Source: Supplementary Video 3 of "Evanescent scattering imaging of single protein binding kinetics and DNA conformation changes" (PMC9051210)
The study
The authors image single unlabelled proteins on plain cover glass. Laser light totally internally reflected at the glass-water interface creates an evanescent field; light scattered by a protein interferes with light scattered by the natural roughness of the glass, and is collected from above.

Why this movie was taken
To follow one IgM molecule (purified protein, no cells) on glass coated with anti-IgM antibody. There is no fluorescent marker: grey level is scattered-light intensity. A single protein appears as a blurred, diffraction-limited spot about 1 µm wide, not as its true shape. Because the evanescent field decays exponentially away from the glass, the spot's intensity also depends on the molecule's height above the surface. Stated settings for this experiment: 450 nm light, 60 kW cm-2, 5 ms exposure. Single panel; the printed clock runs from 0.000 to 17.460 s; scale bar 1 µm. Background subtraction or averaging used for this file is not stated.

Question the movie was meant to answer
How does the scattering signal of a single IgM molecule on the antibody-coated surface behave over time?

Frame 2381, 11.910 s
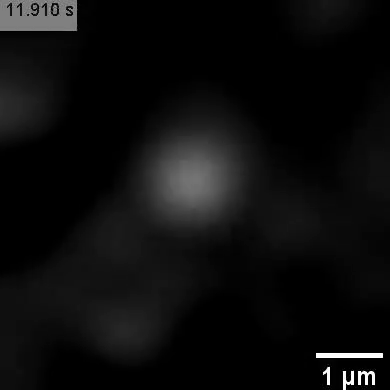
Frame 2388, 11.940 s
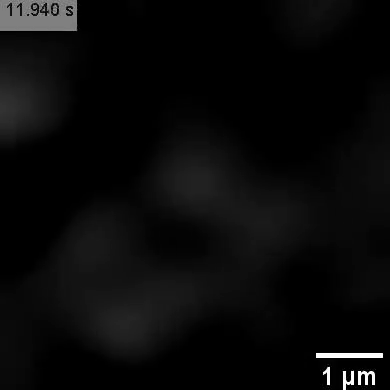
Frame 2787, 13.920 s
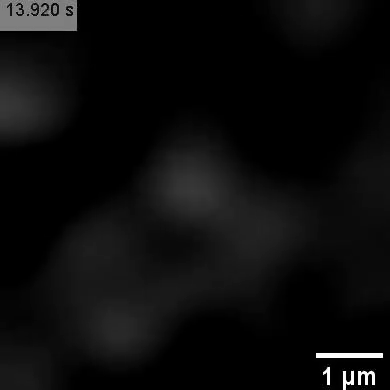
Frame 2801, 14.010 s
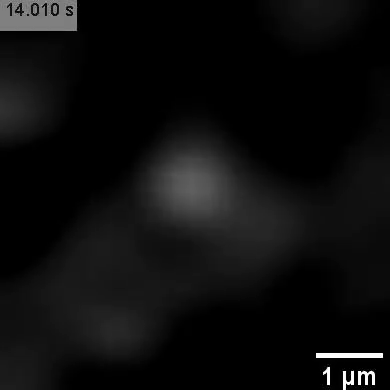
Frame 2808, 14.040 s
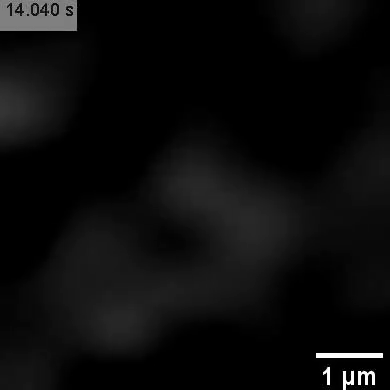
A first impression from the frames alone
A quiet 12 s hold changes within 30 ms to flickering at the same site. Frames: the spot is nearly constant (mostly within about 3%, apart from small dips and one lower step near 8 s) until about 11.88 s. It loses about 70% by 11.94 s, then returns repeatedly for roughly 30-150 ms with near-absence between. Known: a single bond breaking at random should give one departure, and free IgM would wander micrometres in these gaps. A freely swinging short tether should relax within milliseconds. Inference: the attachment itself may have changed, for example from several IgM contacts to one, a half-detached capture antibody, or a photodamaged pair. In that case dwell times before and after the change would belong to different kinetic states and should not be pooled.

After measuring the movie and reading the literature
Held antibody abruptly starts flickering; authors reported it
In one movie, one IgM molecule sits steadily on antibody-coated glass for 12 seconds and then its spot suddenly dims and flickers at about the same place, which is the "binding" to "dancing" switch that the authors themselves describe and plot.

This is one molecule in one movie (1 of 1), and the tests that would show why it changed cannot be run: there is no raw 5 ms trace and no other IgM on anti-IgM. What can be said is that the change is real, local and already reported.

The IgM lands at the first clock tick and stays for nearly twelve seconds. Its spot then brightens for one frame by about a quarter and is 64% below its held level in the next 30 ms frame. Frame-to-frame noise rises six-fold, while three distant sites rise by at most 29%. The flickering light has the shape and place of the original arrival, r=0.96. A particle landing at the top edge shows a clean, quiet step.

The first reading was partly wrong. Only 39% of quiet frames are within 3% of the median. Between returns the spot is dim rather than absent, 39% of the held level on average. There are no two clear levels, the site later reaches 1.6 times the held level, and the dip near 8 s has a neighbouring transient.

A changed attachment of the same molecule is the likeliest cause, about 50%. Several results speak against a simple version. The authors' height formula turns the fall into 120-240 nm, too far for a bound IgM (inference). The fall image carries a side lobe and resembles the quiet fluctuations (0.96) more than the arrival (0.90), and shifting the arrival gives only 0.93. The centre had drifted by about 0.09 µm. Exchange of molecules fits the late brightness, which lies within the spread between IgM molecules in Fig 2. Photodamage is untested; Supp Fig 9 shows stable surface chemistry at this wavelength and power.

Elsewhere, 0 of 12 transient IgM sites on anti-IgA returned, and 0 of 59 long-held sites in three binding panels showed loss and return. Those panels look cumulative and differ in conditions, so they are weak controls.

Fig 4a-d names "binding" and "dancing" for this molecule, puts the boundary at about 12 s and analyses the two states separately. The text and the reply to referees say the adhesion bond softens. Left unreported in what I read are the mean level loss and the later brightening, hidden because differences are plotted. Weaker holding with rebinding is known for bead attachments. What remains new is an untested mechanism.

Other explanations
1. Other IgM arriving, exchanging or adding at the site, about 27%. For: +24% frame just before the fall, though its excess is broad and centred about 0.3 µm away; late level 1.6x, within the spread between IgM molecules in Fig 2e, quartiles 28.0-52.1; neighbour sites gain signal at 11.93 and 16.9 s. Against: 0 of 12 IgM sites on anti-IgA were hit twice in 5 s, not matched in coating or concentration.
2. Local reference-light or background change, or drift against a fixed first frame, about 18%. For: blank first frame and growing halo suggest a fixed reference (inference); centre drift of about 0.09 µm; fall image like the quiet fluctuation map (0.96), with side lobe; a referee raised it. Against: three distant sites do not gain six-fold noise; authors' background SD 0.3 nm, Supp Fig 23. That plot ends near 13.5 s, so it covers little of the flicker.
3. Compression, splice, saturation or laser flicker, about 5%. Against: no saturated or repeated frames, steady distant sites. Black clipping hides negative contrast.
Photodamage is one possible cause within the 50%, untested. Supp Fig 9: surface signal stable for about 1,800 s at 450 nm and 60 kW cm-2, unlike 405 nm. This speaks against linker damage, but did not test an antibody pair.

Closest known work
Nearest: PMC9051210 (opened): same molecule, time and two-state reading. Left over: level changes, and an untested contact-number mechanism.
PMC3443103 (opened, passages): mono- versus divalent bead attachments; rebinding while held by one bond. Same principle, under force.
PMC13140594 (opened, passages): high-speed AFM of single IgM moving on a virus-like particle; authors infer multiple Fab contacts. Lateral, no hold-to-flicker switch in what I read.
PMC9523780 (opened, passages): plasmonic scattering, weak and strong capture times of single complexes; no within-molecule switch in what I read.
PMC12376538 (opened, passages): binding-event tracking with plasmonic scattering; no such switch in what I read.
PMC6026194 (search abstract only): particle mobility changes on single bonds.
Ref. 17, cited for such behaviour, was not found by search and not read.

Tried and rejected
Two-level dwell analysis: no two levels, 30 ms sampling. Global artefacts: rejected by distant sites. Step control: the arrival at the top edge near 16.95 s is seen as 16.9 to 38.8 grey with noise 2.2 afterwards. Shift of the arrival image as an explanation of the fall image: best r 0.93, side lobe left. Loss-and-return search in both other movies: 0 of 59 long-held sites in the three binding panels (20+15+24), weak because the panels look cumulative; 2 of 3 long Tg sites passed but at noise level. The first time axis (15 s) was wrong and replaced by printed-clock anchors. Gaussian centres are unreliable at 12.5-15.2 s.

